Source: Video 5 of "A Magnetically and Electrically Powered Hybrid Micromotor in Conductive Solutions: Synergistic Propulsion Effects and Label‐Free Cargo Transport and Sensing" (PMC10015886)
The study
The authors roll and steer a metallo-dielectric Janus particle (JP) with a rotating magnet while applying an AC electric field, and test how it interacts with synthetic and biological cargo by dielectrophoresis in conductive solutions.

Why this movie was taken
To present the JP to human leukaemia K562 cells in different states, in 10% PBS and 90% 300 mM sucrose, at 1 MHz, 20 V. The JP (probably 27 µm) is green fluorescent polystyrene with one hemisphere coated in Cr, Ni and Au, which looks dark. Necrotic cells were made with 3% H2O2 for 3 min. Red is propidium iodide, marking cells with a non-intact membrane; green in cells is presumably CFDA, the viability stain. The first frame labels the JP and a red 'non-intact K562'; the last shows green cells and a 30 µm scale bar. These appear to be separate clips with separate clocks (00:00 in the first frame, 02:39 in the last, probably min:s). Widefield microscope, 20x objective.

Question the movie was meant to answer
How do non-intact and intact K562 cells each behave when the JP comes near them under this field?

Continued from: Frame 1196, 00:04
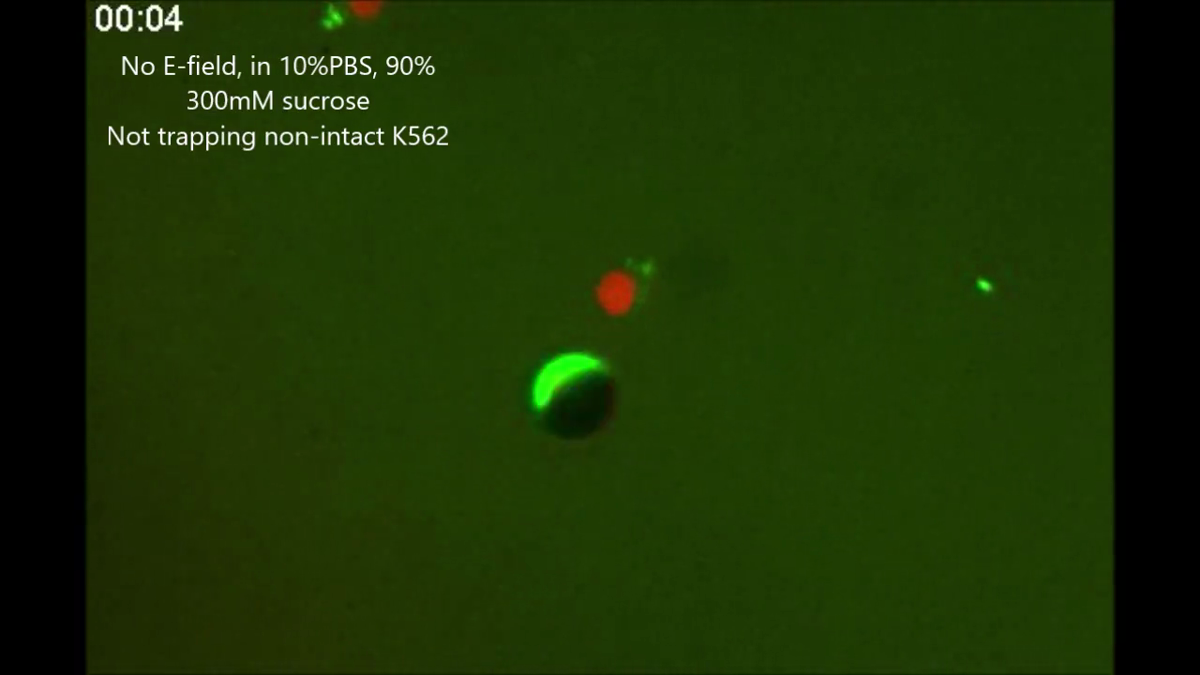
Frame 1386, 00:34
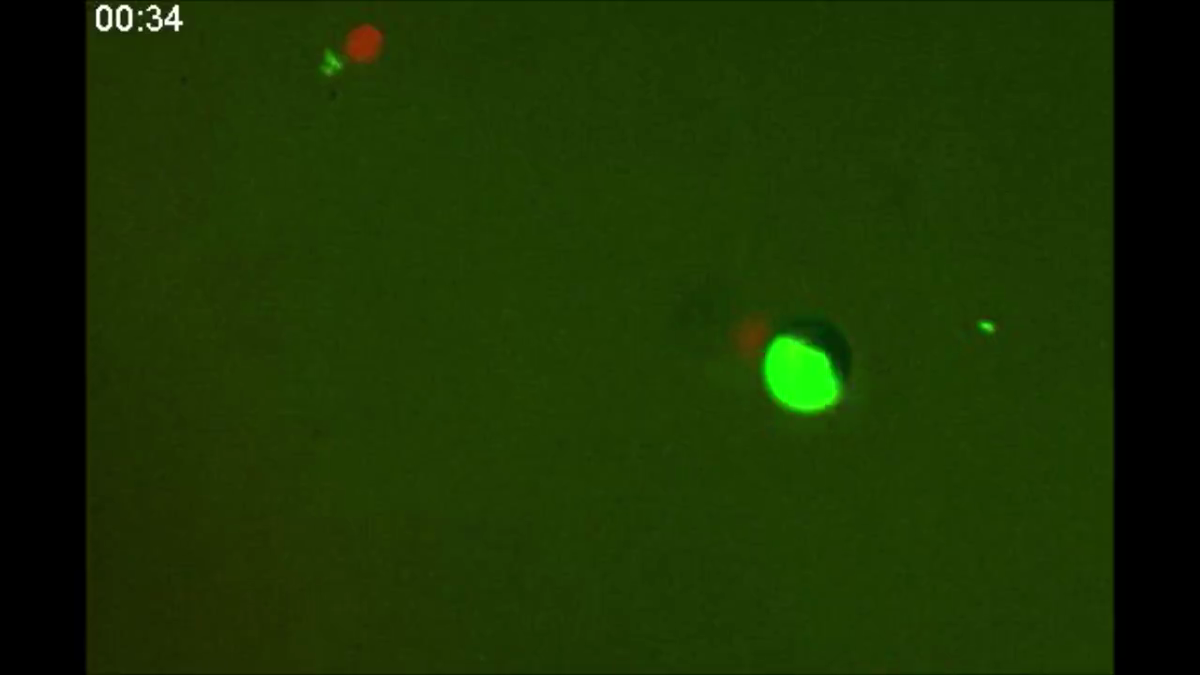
Without the electric field, the damaged K562 cell is still carried along but never settles at one site on the JP. The propidium iodide-stained nucleus moves about 120 µm one way by 00:19, then about 165 µm back by 00:29, keeping near the JP's leading edge or side. It passes about 21 µm from the JP centre, probably in contact, and later lies about 31 µm away, which argues against firm adhesion. The cell faces metal at 00:14 but polystyrene at 00:29, because the JP keeps turning over beneath it, and puncta changing sides around the nucleus suggest the cell tumbles too. The second damaged cell keeps its place on the substrate.

Pushing and recirculating flow around a fast roller (about 20 µm/s) can probably explain this, so co-transport alone does not prove negative DEP. Sustained holding beside one face is the better evidence.

A second JP, with its own propidium iodide-stained cell, appears at the edge of the view between about 00:29 and 00:34, evidently turned by the same magnet, and leaves again. By 00:34 the first cell, followed continuously, is a dim, blurred nucleus about 20 µm from the JP centre, so it has probably changed height beside the rolling sphere.

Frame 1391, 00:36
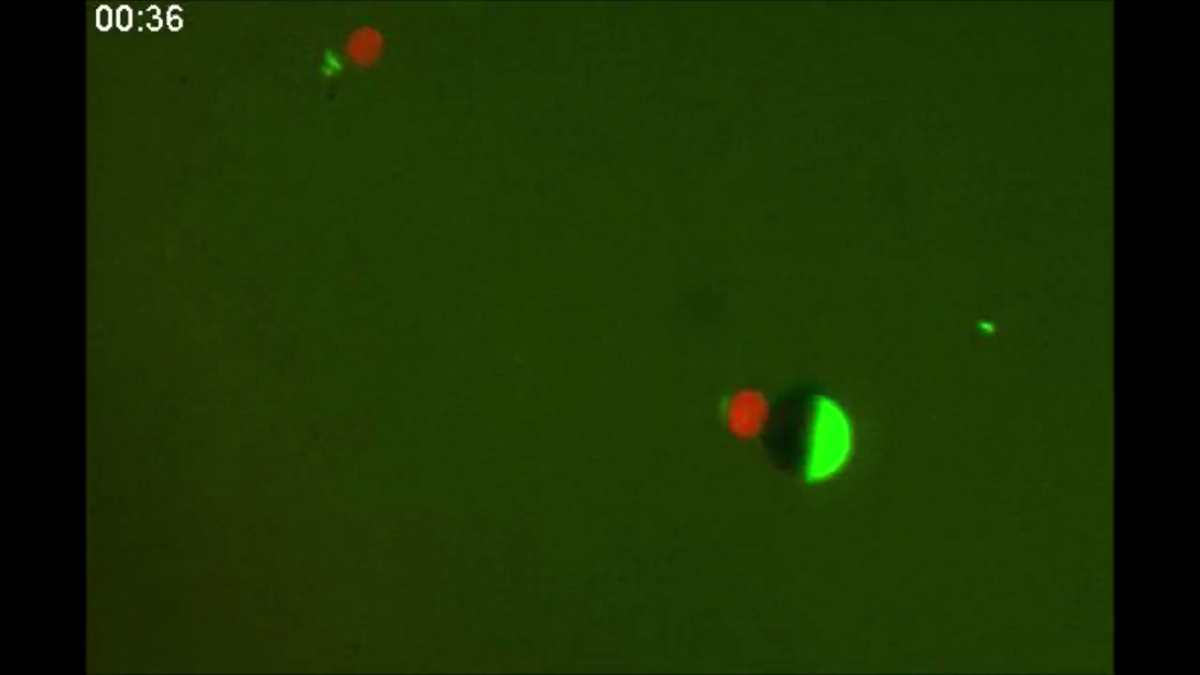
The non-intact K562 cell travels around the JP's flank rather than staying at a fixed site, then ends beside its metal half. By 00:35 its nucleus has advanced about 21 µm while the JP advances only about 9 µm, and the propidium iodide signal comes back sharp and bright. The cell was therefore out of focus at 00:34, not losing dye. If it had been lifted, faster flow near the top of the rolling JP could have carried it forward and down. By 00:36 the JP has gone another 13 µm and the nucleus only about 2 µm, so the cell trails again, still about 20 µm from the JP centre.

The upright metal–polystyrene boundary, metal toward the cell, resembles the earlier holding pose, but here it is probably one phase of a turning particle: the JP showed almost only polystyrene a second before, and it has cycled through such poses since this field-free recording began. Its closeness to the metal is therefore not evidence of trapping.

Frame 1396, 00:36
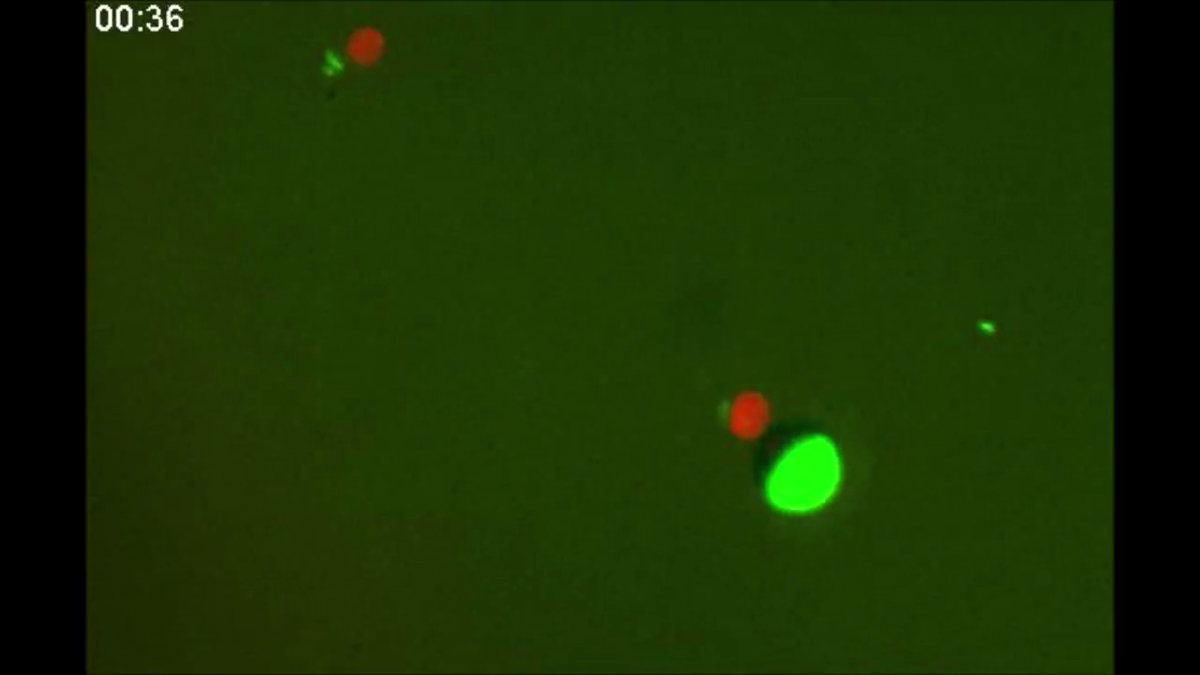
The JP has moved off without taking the non-intact K562 cell with it. Within one clock second, the JP shifts about 10 µm, roughly along its metal–polystyrene boundary. The propidium iodide-stained nucleus moves less than 1 µm, and the faint patch beside it stays on the same side, so the cell neither follows nor tumbles. Its nucleus is about 22 µm from the JP centre, against 20 before, so any contact was not a rigid bond. A soft trap could still be lagging, because the cell also hardly moved early in the field-on sideways tow. Whether the cell catches up and recentres will be the useful test.

The metal face has turned about 45° toward the cell while the cell's bearing has changed about 25°, so this pole now points at the nucleus. The JP has also tilted by perhaps 20–25°, exposing more polystyrene. A boundary that tips over within a second is being turned by the magnet, not held upright by an AC field.

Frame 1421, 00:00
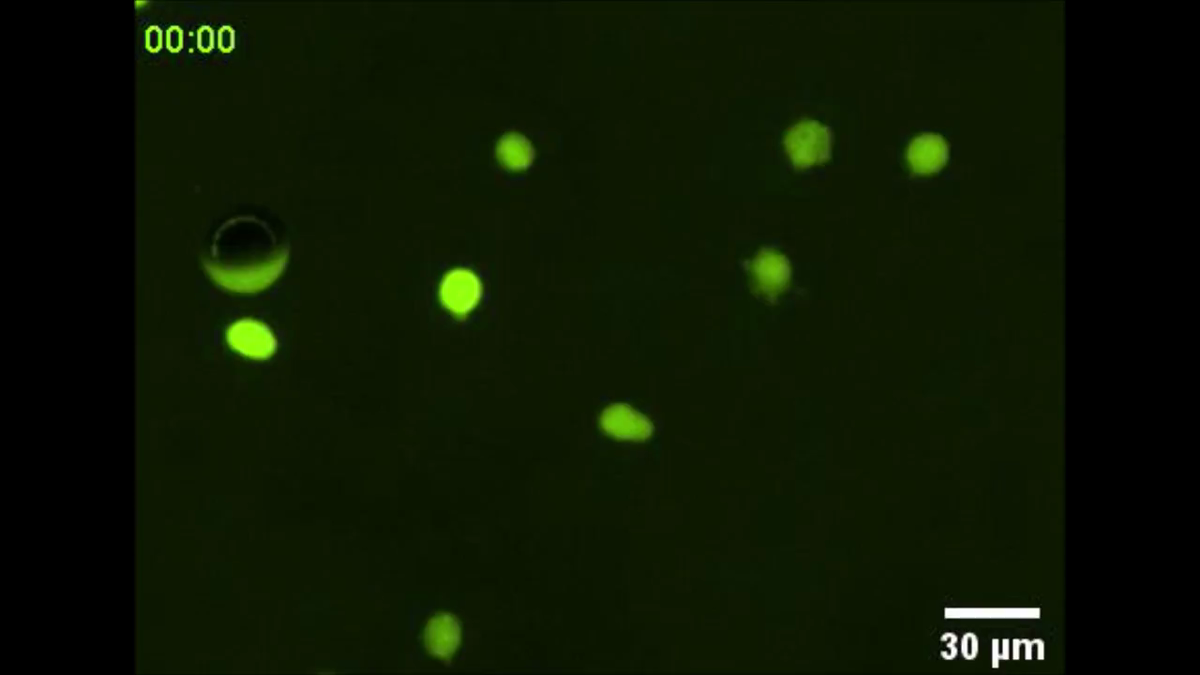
Without the electric field, the JP rolls away and leaves the damaged K562 cell behind. From 00:36 to 00:39 the JP travels about 45 µm, then nearly stops. The propidium iodide-stained nucleus follows only about 6–7 µm, its attached patch turning partway around it, then halts about 55 µm from the JP centre. This is the separation test I wanted: no soft trap recentres the cell and no adhesion keeps hold, so the small drag is probably JP-driven flow. It strengthens the case that the earlier sustained holding needed the field.

A new recording now presents eight cells carrying the presumed CFDA product, which esterases release and an intact membrane retains. Brightness varies, probably through uneven esterase activity or leakage; several cells bear small protrusions resembling blebs, so "intact" need not mean unstressed. The nearest cell lies about 7 µm off the JP's polystyrene side. If its interior is still ion-rich, it should be drawn to strong field, but a single frame cannot yet show that.

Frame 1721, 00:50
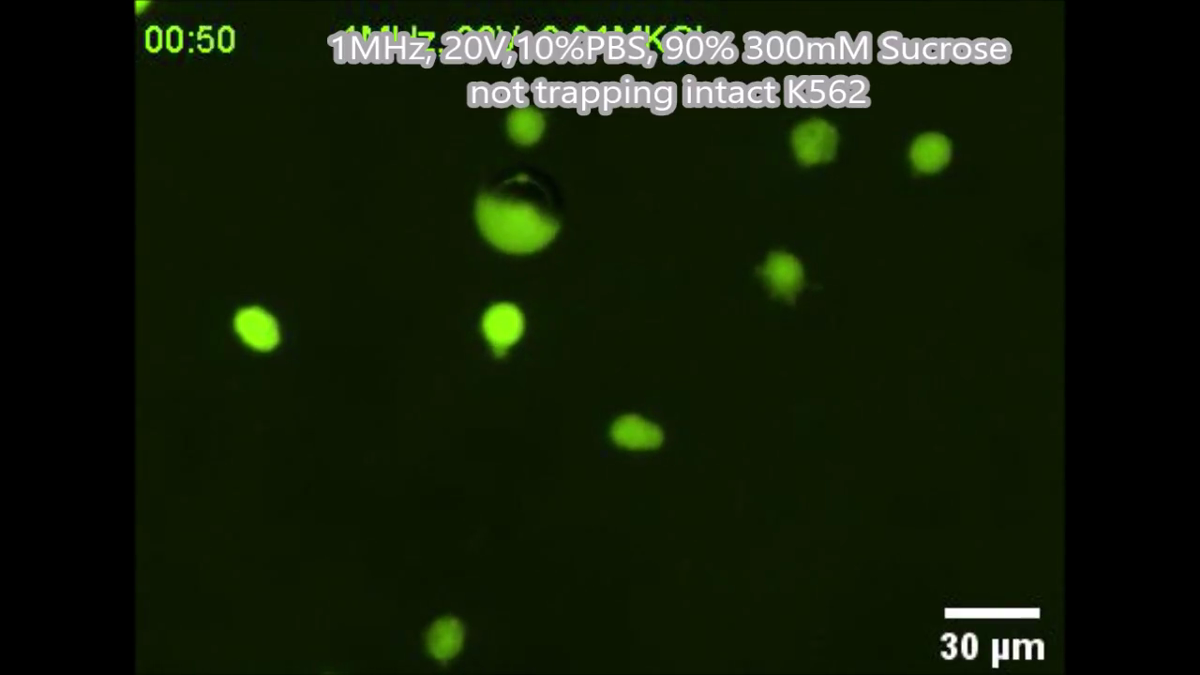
The intact K562 cells let the JP pass without being captured. The JP travels about 85 µm in uneven bouts and threads between two CFDA-bright cells, which shift apart: one by about 17 µm, the other by about 9 µm. The latter ends beside the metal half, where the damaged cell was held, but an approximately 7 µm gap remains and nothing visibly draws it in.

The first shift began with the JP still about 50 µm away, too far for steeply decaying dielectrophoresis, so JP-driven flow is more likely. The originally nearest cell was left behind, moving about 4 µm, similar to several distant cells.

An underlying annotation appears only by 00:24, when the JP stops tumbling and keeps an upright boundary, so the field may have come on then. That departure was probably field-free and cannot test my predicted attraction. The later separation fits exclusion from the weak-field pocket, as expected for ion-rich cells, but flow could do it too. Retained CFDA signal suggests the membranes stay sealed.

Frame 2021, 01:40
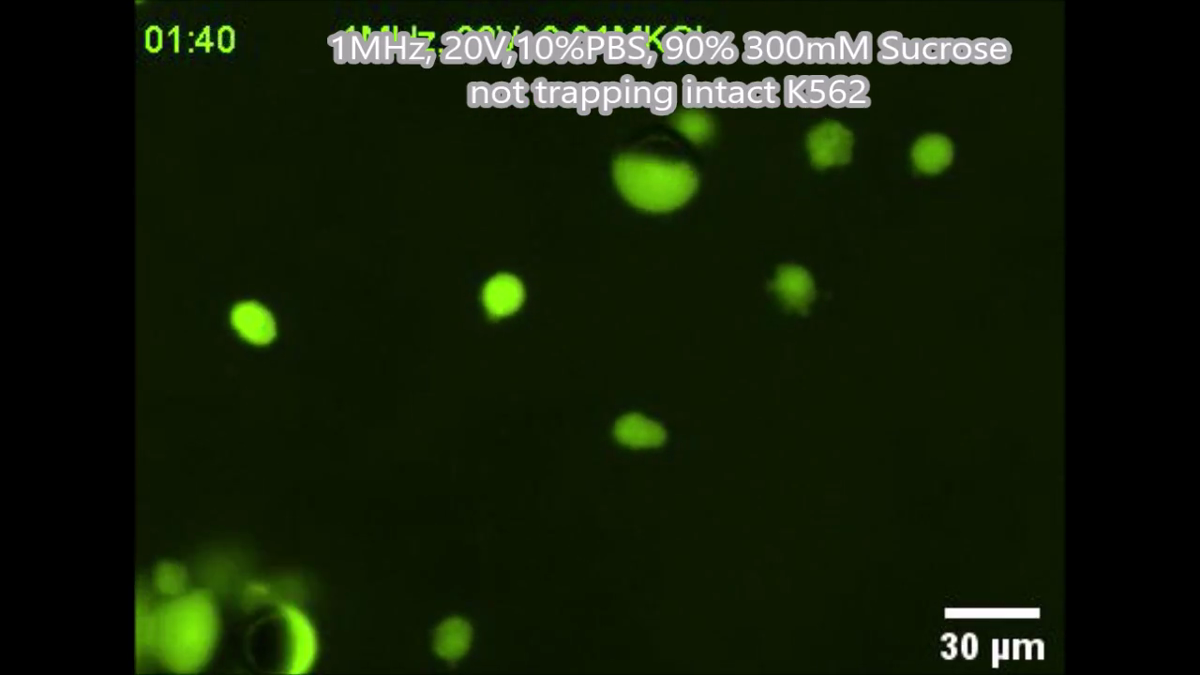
The intact K562 cell beside the metal half is passed by the JP and then carried around it, rather than captured. Until about 01:17 the JP advances roughly 20 µm, then backs up about 40 µm by 01:27, yet this cell shifts only a few micrometres. As the JP advances again, apparent contact is reached by 01:31, with no obvious attraction or repulsion. The JP then slides past, and by 01:33 the cell has drifted slightly backward to its trailing flank.

The cell follows there until about 01:36, blurs, is almost hidden over the metal side at 01:38, and reappears ahead by 01:40. Over this stretch the JP travels about 48 µm and the cell about 52 µm. A cell lifted at the trailing flank and set down in front is what flow over a rolling sphere would do, so flow probably carries it. Passing co-transport does not prove trapping; weak positive DEP or brief adhesion remains possible.

The bright cell shifts about 7 µm after 01:31, and two cells ahead of the JP about 5 µm, fitting local flow. At least two more JPs amid blurred bodies enter, probably driven by the same magnet; their cargo cannot be identified.

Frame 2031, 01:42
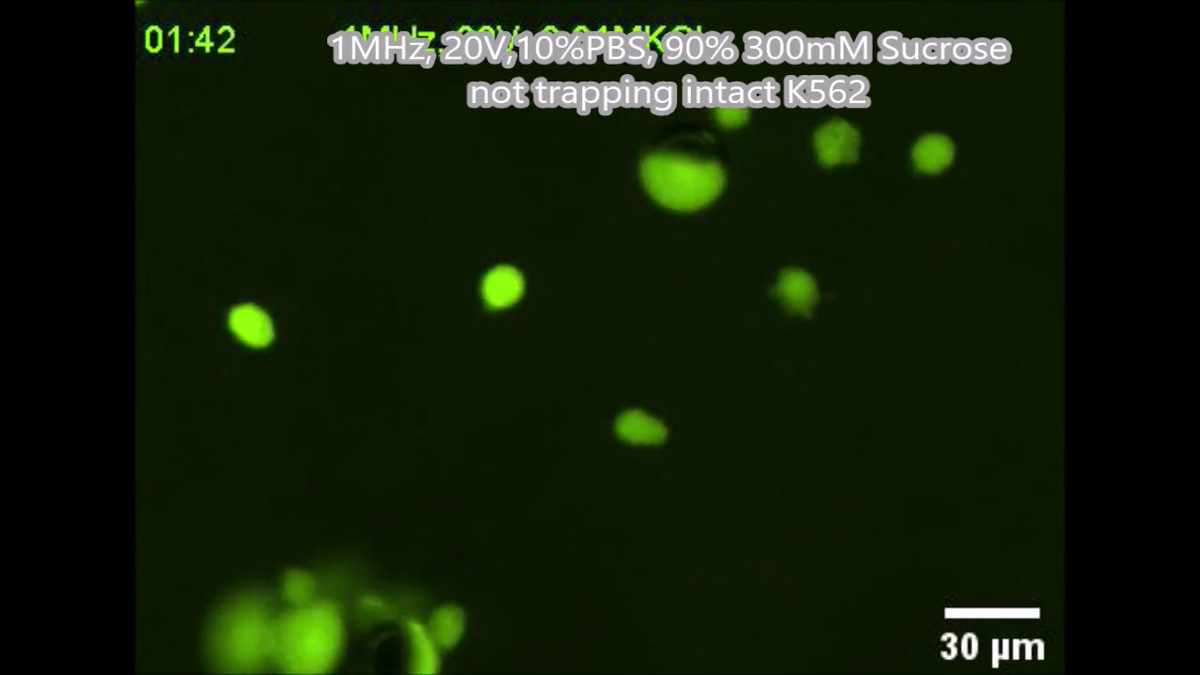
The intact K562 cell beside the metal half is now slipping ahead of the JP rather than being held. As the JP advances about 9 µm in two seconds, the cell moves about 12–13 µm, forward and outward. It goes from apparent contact to roughly 24 µm from the JP centre, leaving a gap of perhaps 5 µm (lettering covers part of it). This weakens firm adhesion and strong positive DEP, the remaining alternatives for its co-transport. Displaced fluid probably carries it, since the cell ahead also shifts about 2–3 µm without contact; weak repulsion is not excluded.

The second group contains at least two 27 µm-class particles. They turn together, from metal to bare polystyrene and back in about two seconds, matching 30 rpm, and cover about 40 µm. Several smaller, blurred bodies, probably cells, travel with the cluster, by trapping, adhesion or flow. A lone CFDA-bright cell in its path shifts about 4–5 µm, only as the cluster reaches it.

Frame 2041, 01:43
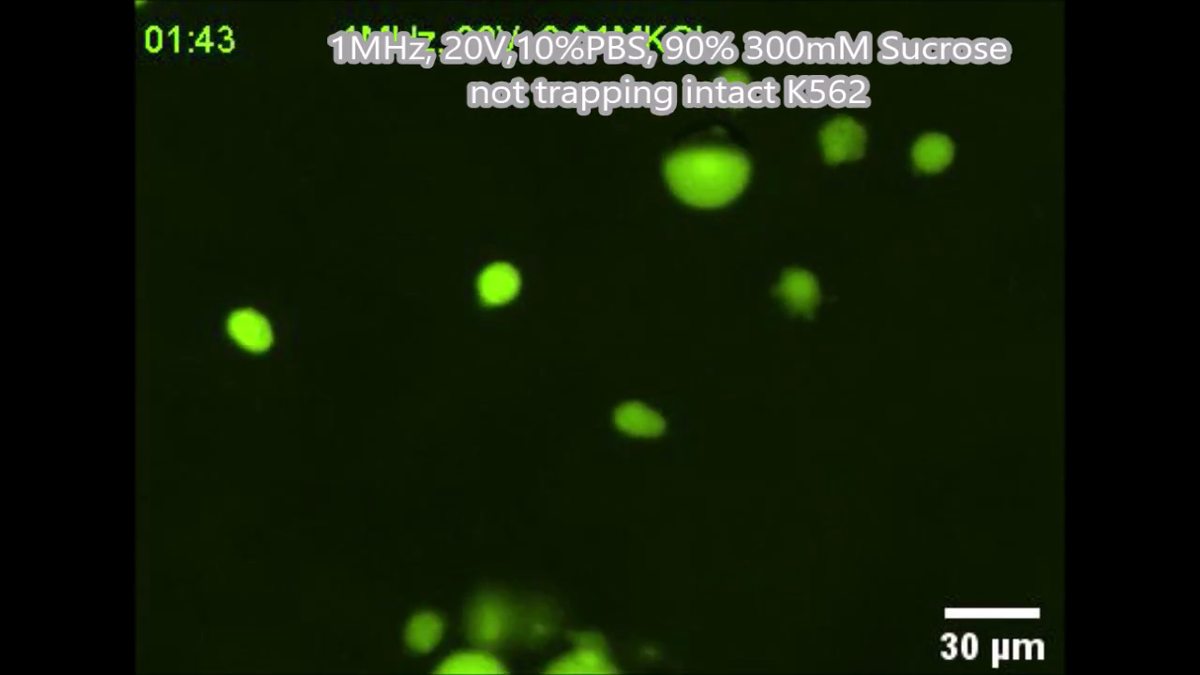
The intact K562 cell beside the metal half is moving outward rather than settling where the damaged cell was held. The JP rolls about 7 µm along its boundary, while the cell moves roughly 10 µm outward, almost at right angles, to about 28 µm from the JP centre (lettering hides part of it). One second is too short to exclude a soft trap, because the damaged cell also lagged before recentring. A weak-field pocket should expel an ion-rich, positive-DEP cell, but the JP also tilts, briefly showing more metal, and flow from that wobble could push the cell aside. The cell ahead moves only about 2 µm, away from the JP.

The other cluster rolls some 45–60 µm, faster than this JP, and cells 60 µm or more away drift about 1–2 µm: one ahead moves away, one behind moves toward it. That pattern suggests flow around a rolling body. Several blurred cells still lie over or beside it, but one now trails at its edge, so I cannot say whether all remain attached.

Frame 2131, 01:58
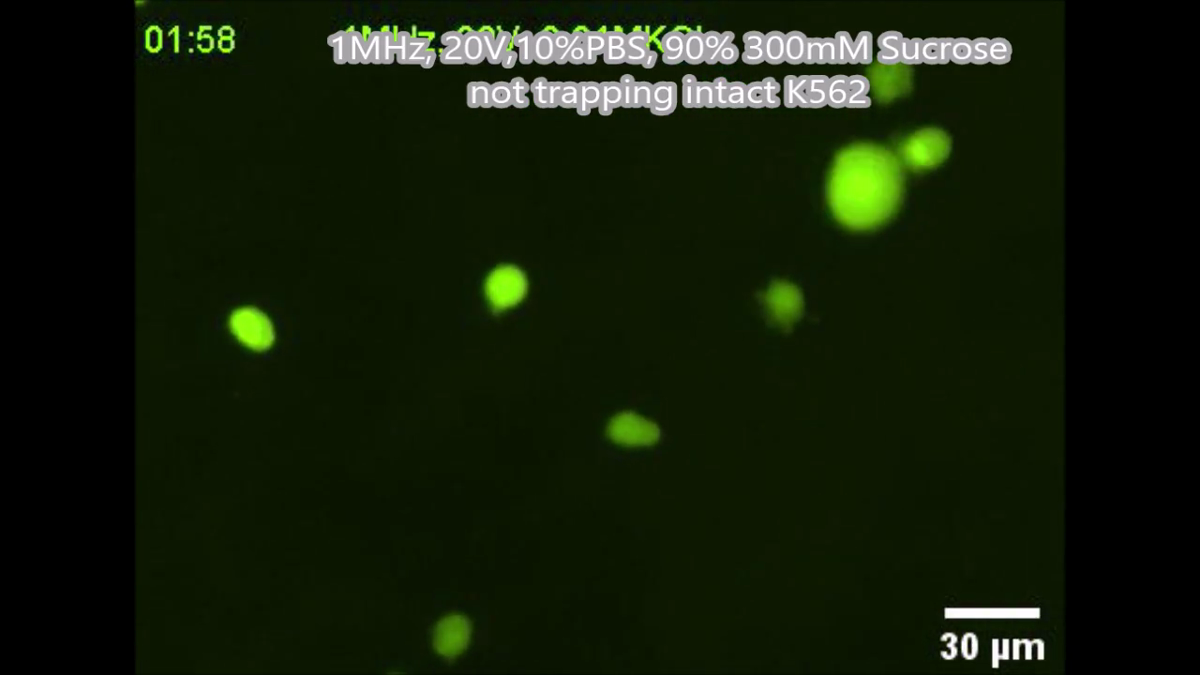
The intact K562 cell beside the metal half circulates around the rolling JP a second time instead of settling there. It first falls behind as the JP advances at about 4–5 µm/s, then by 01:50 moves about 10 µm forward and inward to the trailing flank. There it blurs, is hidden at 01:53, and a blurred cell, almost certainly the same one, emerges ahead by 01:54. It rose over the JP in the same way between 01:36 and 01:40, and a repeated loop in the rolling direction favours flow that lifts and carries the cell past; brief attraction is possible.

The lobed cell is displaced about 24 µm toward the metal side while staying about 31 µm from the JP centre, consistent with flow or weak repulsion. Its round neighbour hardly moves until the JP is within about 5 µm, so it is probably adhered, and strong attraction is unlikely.

By 01:58 the JP has stopped advancing and tumbled to show bare polystyrene; magnetic steering or loss of field alignment could explain this. The blurred cell now overlaps the round one; both retain CFDA signal.

